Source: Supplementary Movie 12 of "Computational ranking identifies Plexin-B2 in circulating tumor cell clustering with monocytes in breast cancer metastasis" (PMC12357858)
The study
The authors remove, reduce or mutate PLXNB2 in breast cancer cells and test what this does to cell-cell association in culture and to metastasis in mice.

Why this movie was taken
It is one of a set of clustering assays comparing control cells, PLXNB2 knockout cells, and knockout cells given back full-length or mutant PLXNB2. Here, human triple-negative MDA-MB-231 knockout cells express mRBD, PLXNB2 with a mutated intracellular Rho-binding domain. In the standard assay, 20,000 cells per well are plated as a single-cell suspension in non-adhesive PolyHema-coated 96-well plates and followed in an IncuCyte live-cell imager for up to 24 h. Single panel; tumor cells are green, presumably from their GFP label (luciferase-eGFP and/or Cas9-GFP; not stated for this movie). 10 frames; no clock is printed and the frame interval is not given. Scale bar 300 µm; field 1.70 x 1.27 mm.

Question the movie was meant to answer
How do suspended knockout cells carrying the Rho-binding-domain mutant behave over time, and do they associate with one another?

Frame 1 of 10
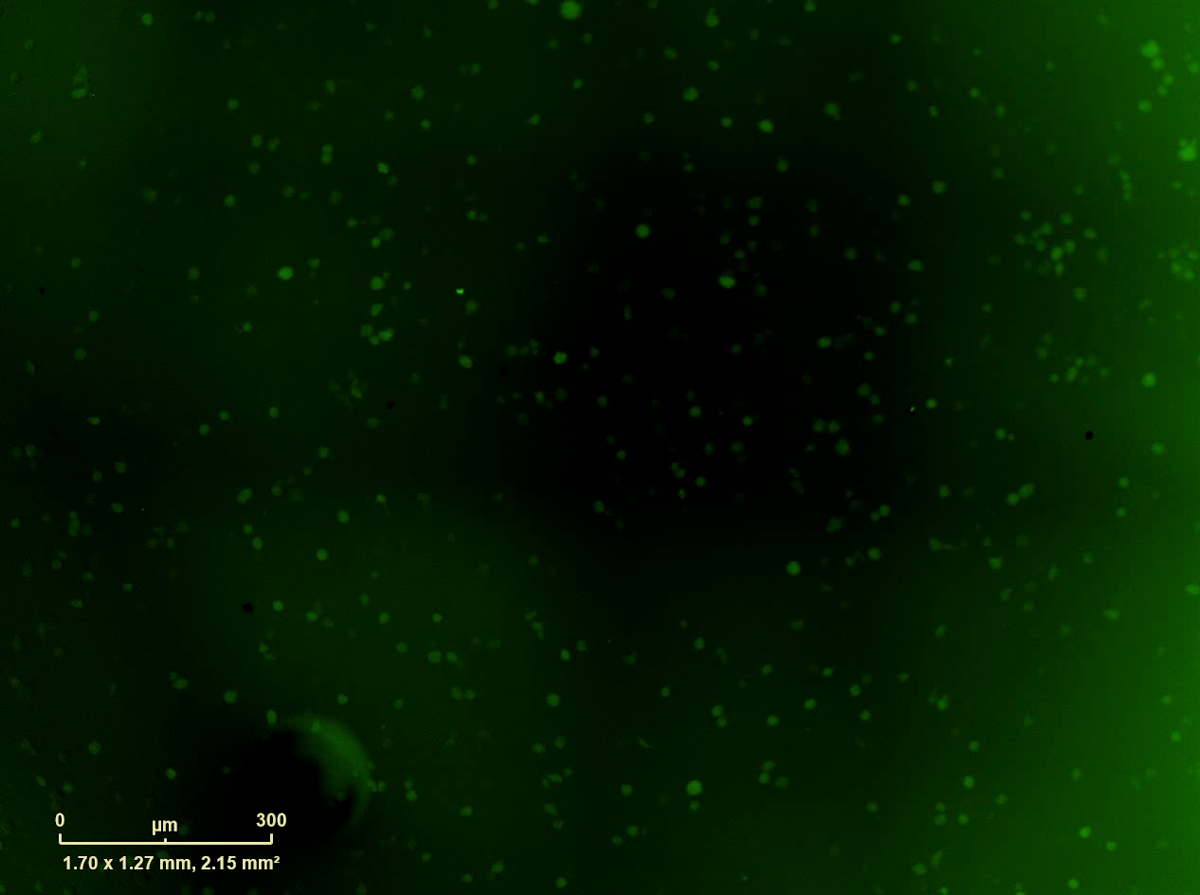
These breast cancer cells have been denied a substrate: PolyHema blocks attachment, so with little matrix for integrins to grip, they stay rounded and the main lasting contacts open to them are with one another. MDA-MB-231 cells are mesenchymal-like and known to have little E-cadherin, so clustering here probably relies on other adhesion molecules, strengthened by cortical actin once cells meet. Plexin-B2 is a semaphorin receptor whose cytoplasmic part combines a GAP domain, acting on Rap-type GTPases in other work, with a Rho-binding domain that engages Rac and Rnd family GTPases. Through these it can tune adhesion and actomyosin contractility. These knockout cells carry only the Rho-binding-domain mutant, so the assay asks whether association needs that GTPase link or can proceed through the rest of the protein.

The population is now largely dispersed. Most GFP-labelled cells are separate, round bodies roughly 15–20 µm across, as expected for detached single cells, with scattered pairs and a few loose groups in which individual outlines remain distinct. Such proximity could come from chance settling or incomplete dissociation, so it does not yet show adhesion. Brightness differs between cells, probably through GFP level and height in the well; the uneven background makes it a poor measure of expression.

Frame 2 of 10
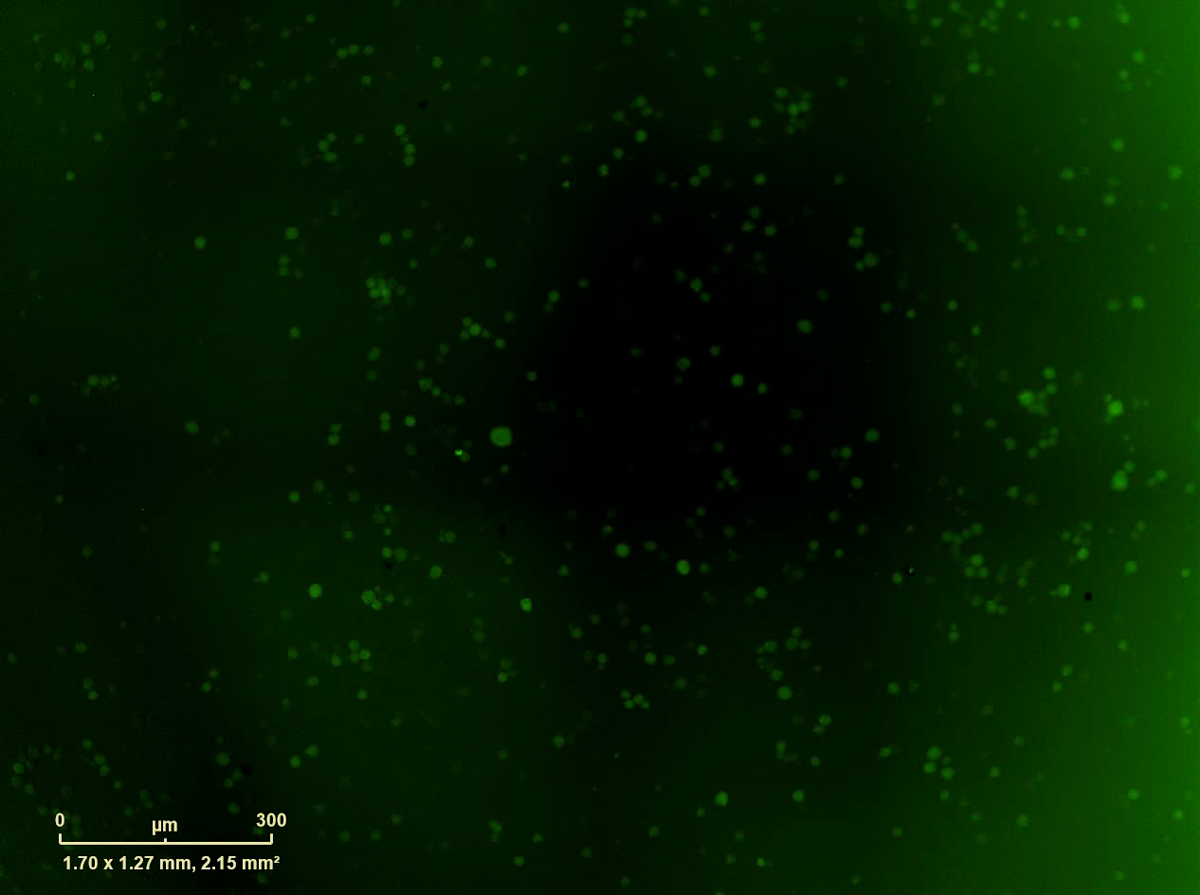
The mutant-expressing cells are still mostly single, but small loose groups of about three to eight are now more common, nearly twice as many as random scatter at this density would give. They are not gripping the well: fixed specks on its floor all shift together as the imaged field moves, while the cells take up a new arrangement relative to them. Most individual cells therefore cannot be matched between frames. One body about 30 µm across, which could be a large cell or an unresolved cluster, resembles one in the previous frame; if it is the same, it has been carried about 380 µm over the floor. Such free movement fits settling and slow convection bringing cells together rather than migration, since rounded cells without traction can hardly crawl.

Within the groups, the cells touch but keep round, separate outlines. Contacts that are strengthening usually flatten as adhesion recruits cortical actin and overcomes cortical tension, so these are probably early, weak contacts or simple crowding. Because different cells may have drifted into view and flow can crowd cells unevenly, the increase is only tentative evidence of association, and it cannot yet say whether losing Rho-binding-domain signalling slows it.

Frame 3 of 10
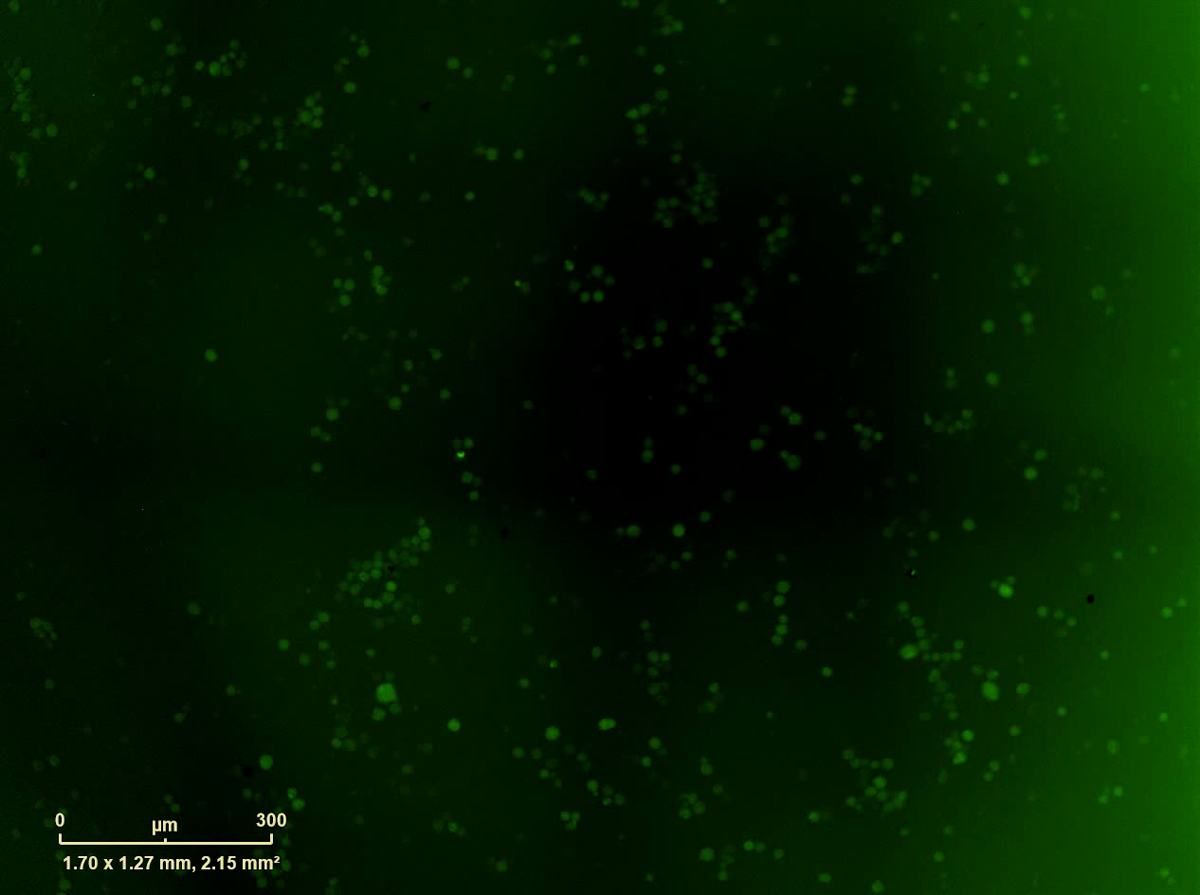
The mutant-expressing cells are now gathering into larger but open assemblies. Short chains, branched strings and loose patches of roughly ten to twenty-five cells have appeared, with emptier fluid between them, though many singles and pairs remain. The emptier gaps make the tentative association in the last note more convincing, because drift of an evenly scattered population through the field would not produce them. Convection could still herd cells into patches without adhesion.

The chains are informative. Particles that stick where they first collide, and then cannot roll or pull closer, build branched, ragged aggregates; cells that tighten their contacts by actomyosin contraction round up into compact clusters. Here the cells keep round outlines and visible gaps, so any bonds are probably weak or young, and compaction has not begun. The matching control cells, and knockout cells given no PLXNB2 back, form equally open strings and patches at this frame number. The looseness therefore fits an early stage better than a defect of the mutant, although frame timing may differ between movies.

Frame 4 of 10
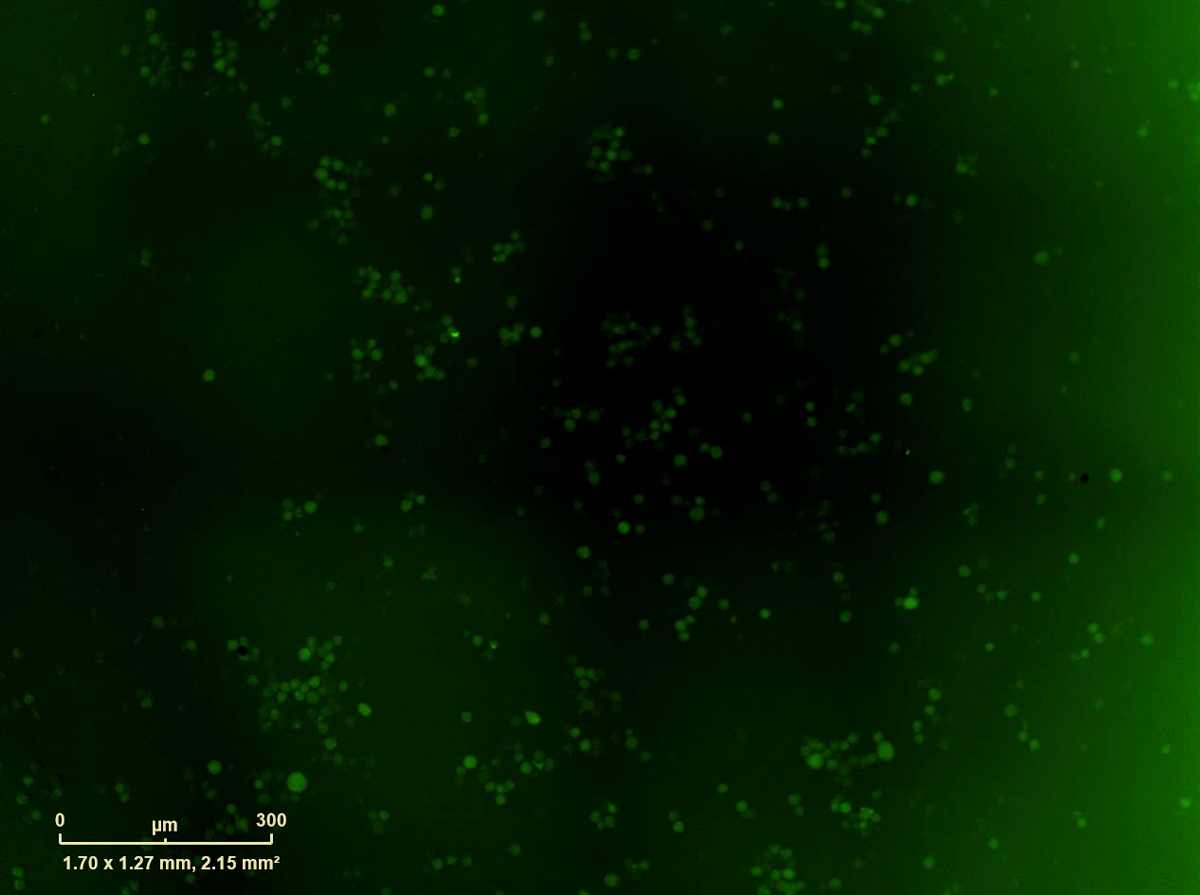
The mutant-expressing cells are being carried along as patches, but those patches have not tightened. The loose assembly of roughly twenty-five cells and the large bright body near it have probably drifted together by about 320–350 µm relative to the well floor, and the assembly has loosened and changed shape on the way. A chain between two bright cells, over 700 µm away, has moved a similar distance in the same direction.

Nearby singles drift in broadly the same direction too, so shared movement alone reflects flow and does not prove adhesion. The large body, if matched correctly, has lost the small cells that adjoined it, as expected of weak contacts or mere crowding. The chain between the bright cells appears shorter and denser, suggesting local gathering by adhesion or uneven flow. Cells still keep round outlines, so there is no sign yet of contractile compaction, and the role of the Rho-binding domain remains open.

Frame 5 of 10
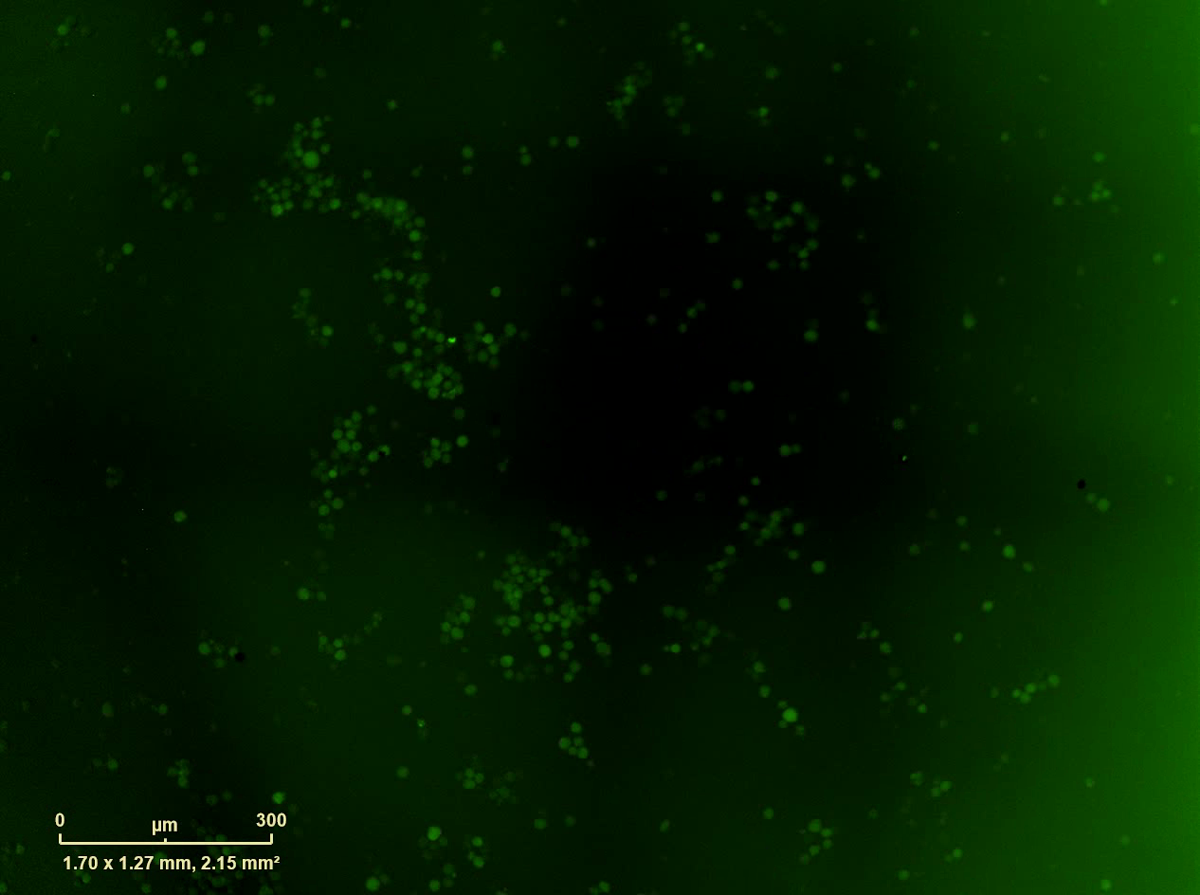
The mutant-expressing cells are now joining into much larger, still open assemblies. One patch holds roughly fifty cells across about 200 µm, and a ragged, gap-interrupted string runs for some 400 µm between denser knots, while the fluid around them holds fewer cells. The small groups of the previous frame cannot be traced into these structures, so some may have drifted in whole. Still, their size suggests that groups are now meeting groups, which builds aggregates faster than adding single cells one at a time. Flow or settling probably brings them together, and weak adhesion could then hold them.

Within a few knots, cells sit closer and their outlines partly merge, which could be firmer contacts or simply cells overlapping in depth. Most remain round with gaps between them, so contractile compaction is still not evident. Gathering on this scale is therefore possible with the Rho-binding domain mutated, but whether the cells are firmly bonded, or gather more slowly than controls, remains open.

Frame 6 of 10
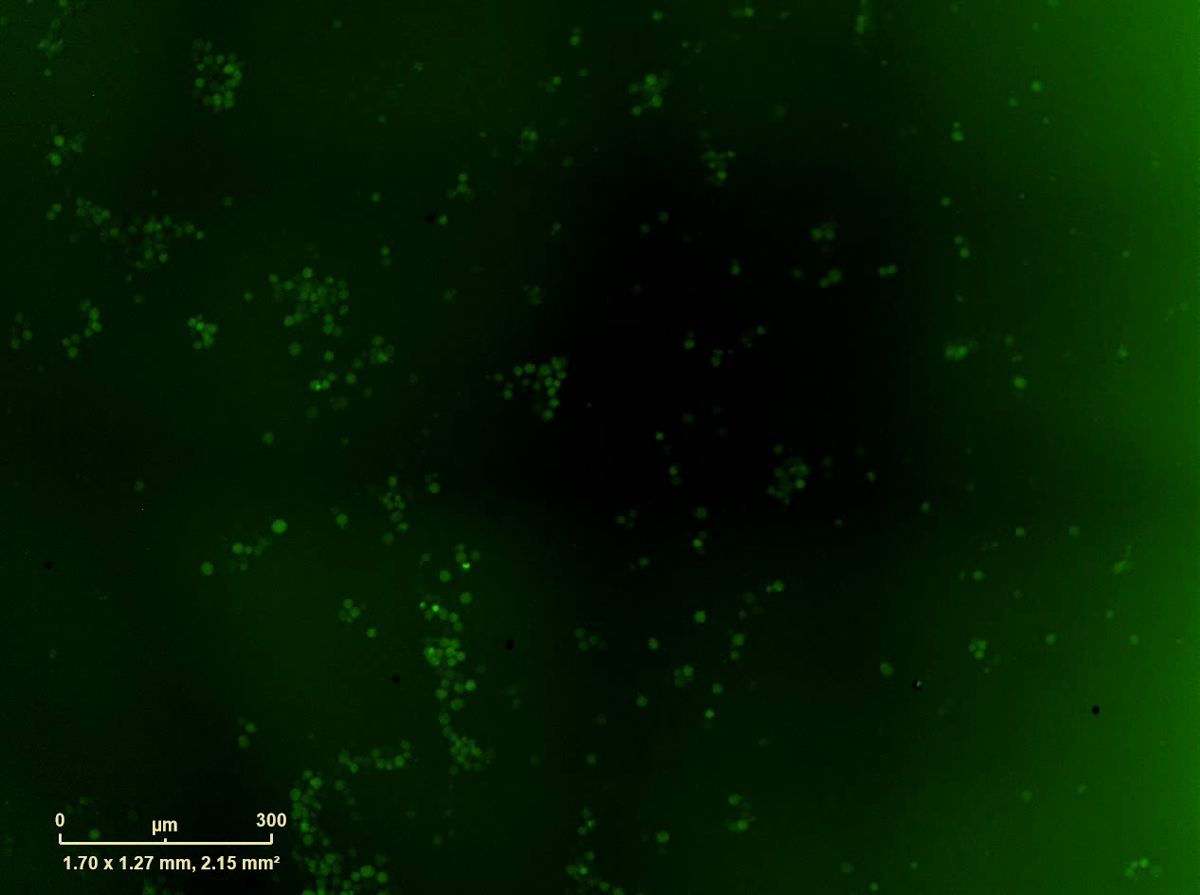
The mutant-expressing cells remain partly gathered, and some groups may be starting to tighten. The fixed specks show that the imaged field has moved about 320 µm across the well, but most of the floor beneath the large patch seen before is still in view. Its absence therefore means that it drifted on, probably out of the field with the flow, or that it came apart; neither can be seen. Fewer cells are in view overall, so some have been carried away.

Once the field shift is allowed for, one open, ring-like group of some fifteen to twenty cells lies near a denser knot with much less space between its cells. If they are the same group, its neighbours have drawn closer, through stronger adhesion, cortical contraction or simply flow, loss of outer cells and stacking in depth. A rosette of about twenty-five cells, newly in view, is also rounder than the earlier strings.

This slightly weakens my view that compaction is absent, but other groups stay open, with crescents, a broken chain and round cell outlines. Loose association persists with the Rho-binding domain mutated, while robust tightening is still unproven.

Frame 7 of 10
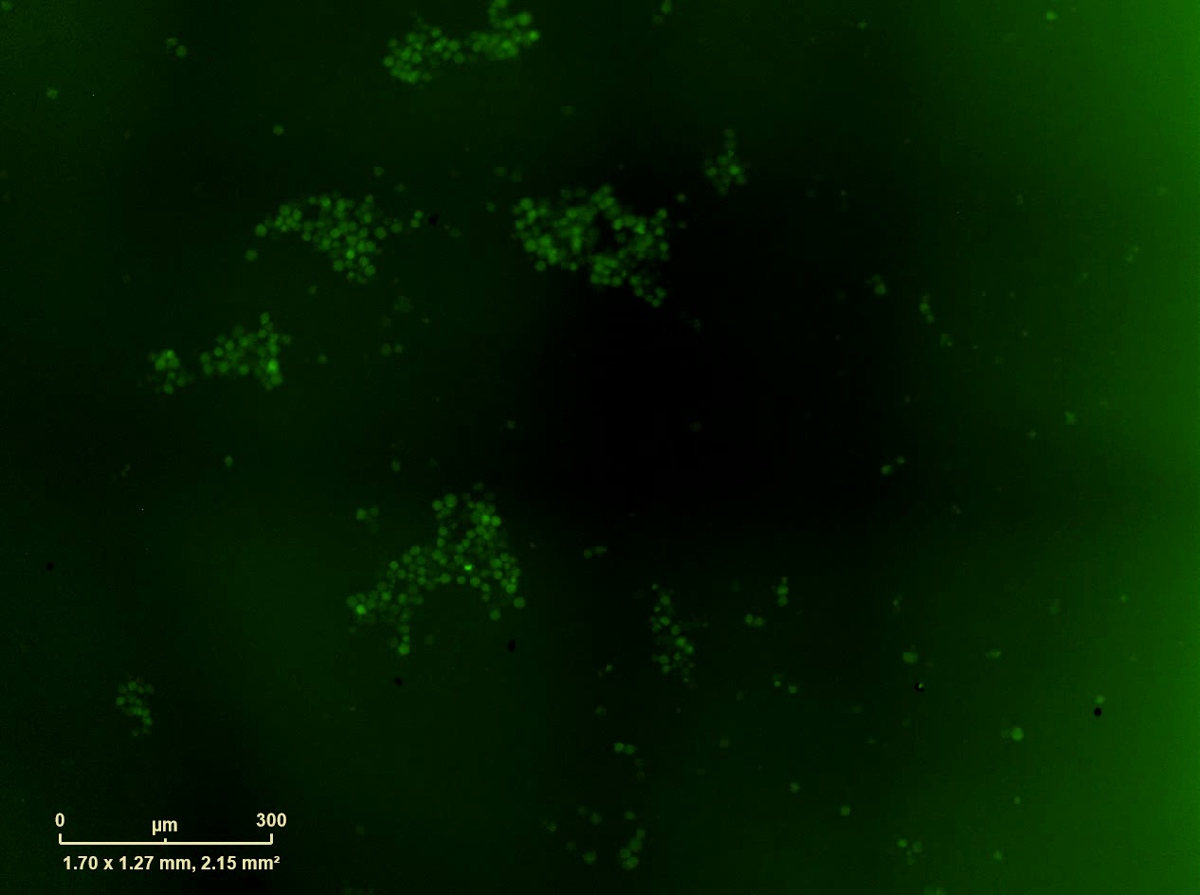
The mutant-expressing cells are now concentrated in a few much larger assemblies, the strongest sign of association so far. The fixed specks have barely moved, so this is nearly the same patch of well floor, yet the scattered small groups have given way to four or five patches of several dozen cells. The two largest span about 260–285 µm, with noticeably fewer singles between them. Their lobes and narrow bridges suggest groups joining groups, although no merger can be traced and some patches may have drifted in whole.

Enlargement is outpacing tightening. Cells pack more closely, with overlapping outlines in places, but the patches keep internal holes, concave edges and many round cells, so my hint of compaction now looks local at most. Weak bonds holding cells brought together by flow or settling would explain this. Extensive gathering evidently does not require an intact Rho-binding domain. It may not require PLXNB2 at all, because knockout cells given no PLXNB2 back also build large open assemblies in their own movie, so gathering alone does not show that the mutant protein is working. Bond strength remains untested here.

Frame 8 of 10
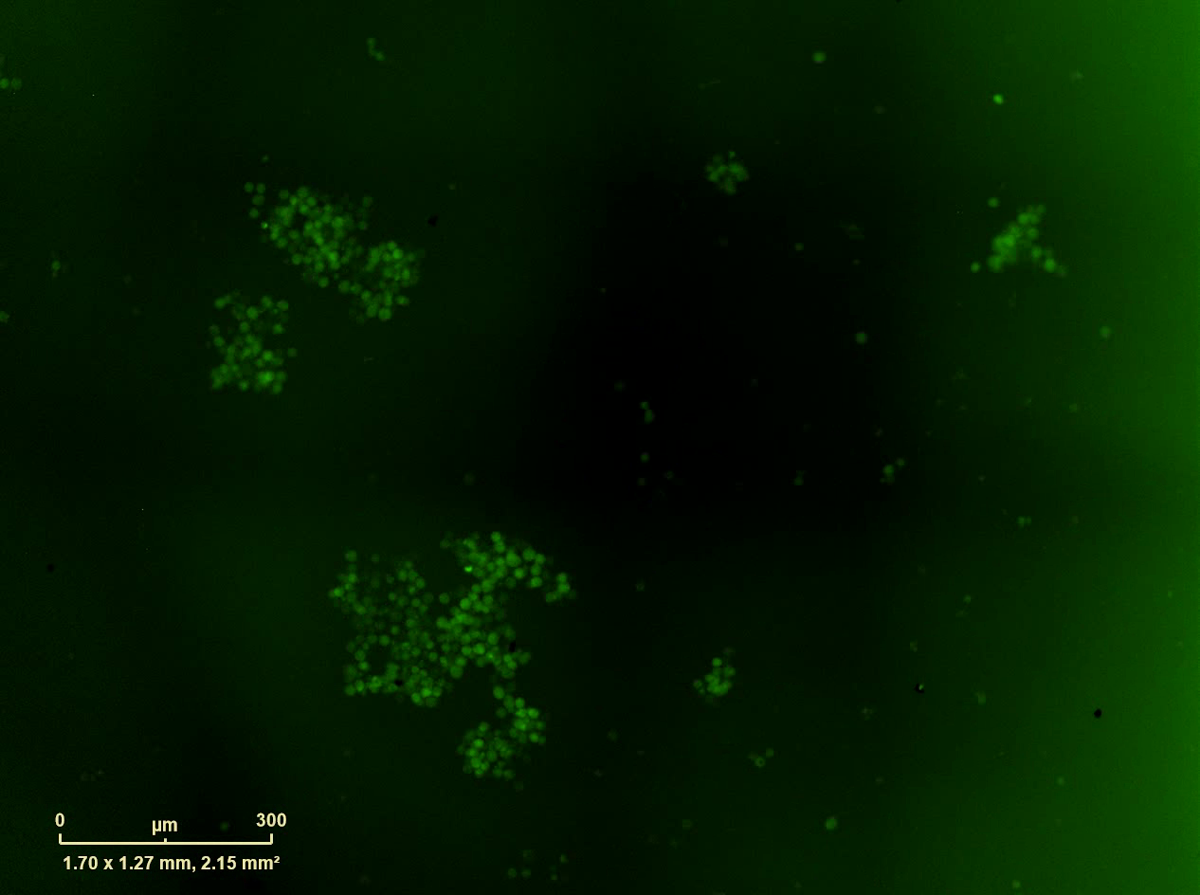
The mutant-expressing cells are now held in still larger assemblies, with groups apparently joining groups. The fixed specks have not moved, so this is the same stretch of well floor, and the biggest assembly is now about 350 µm across, with perhaps 200 cells and roughly twice the area of the largest one before. The large holed patch and the one cut off by the field edge are gone from their places; they may have drifted into other assemblies or out of view. One patch that seems to have kept its place now carries a second lobe and covers about 70% more area. That is the best candidate so far for a merger, though the joining itself falls between frames.

Packing differs within the big assembly: a dense arm adjoins a sparser, gap-filled region, and a narrow neck leads to a compact knot. That is what recently joined groups with weak bonds would look like. Two small ragged tufts may now be rounder, denser rosettes, one in place and one after a short drift, but this again hints at only local tightening. Most cells keep round outlines, so gathering still outpaces compaction without an intact Rho-binding domain.

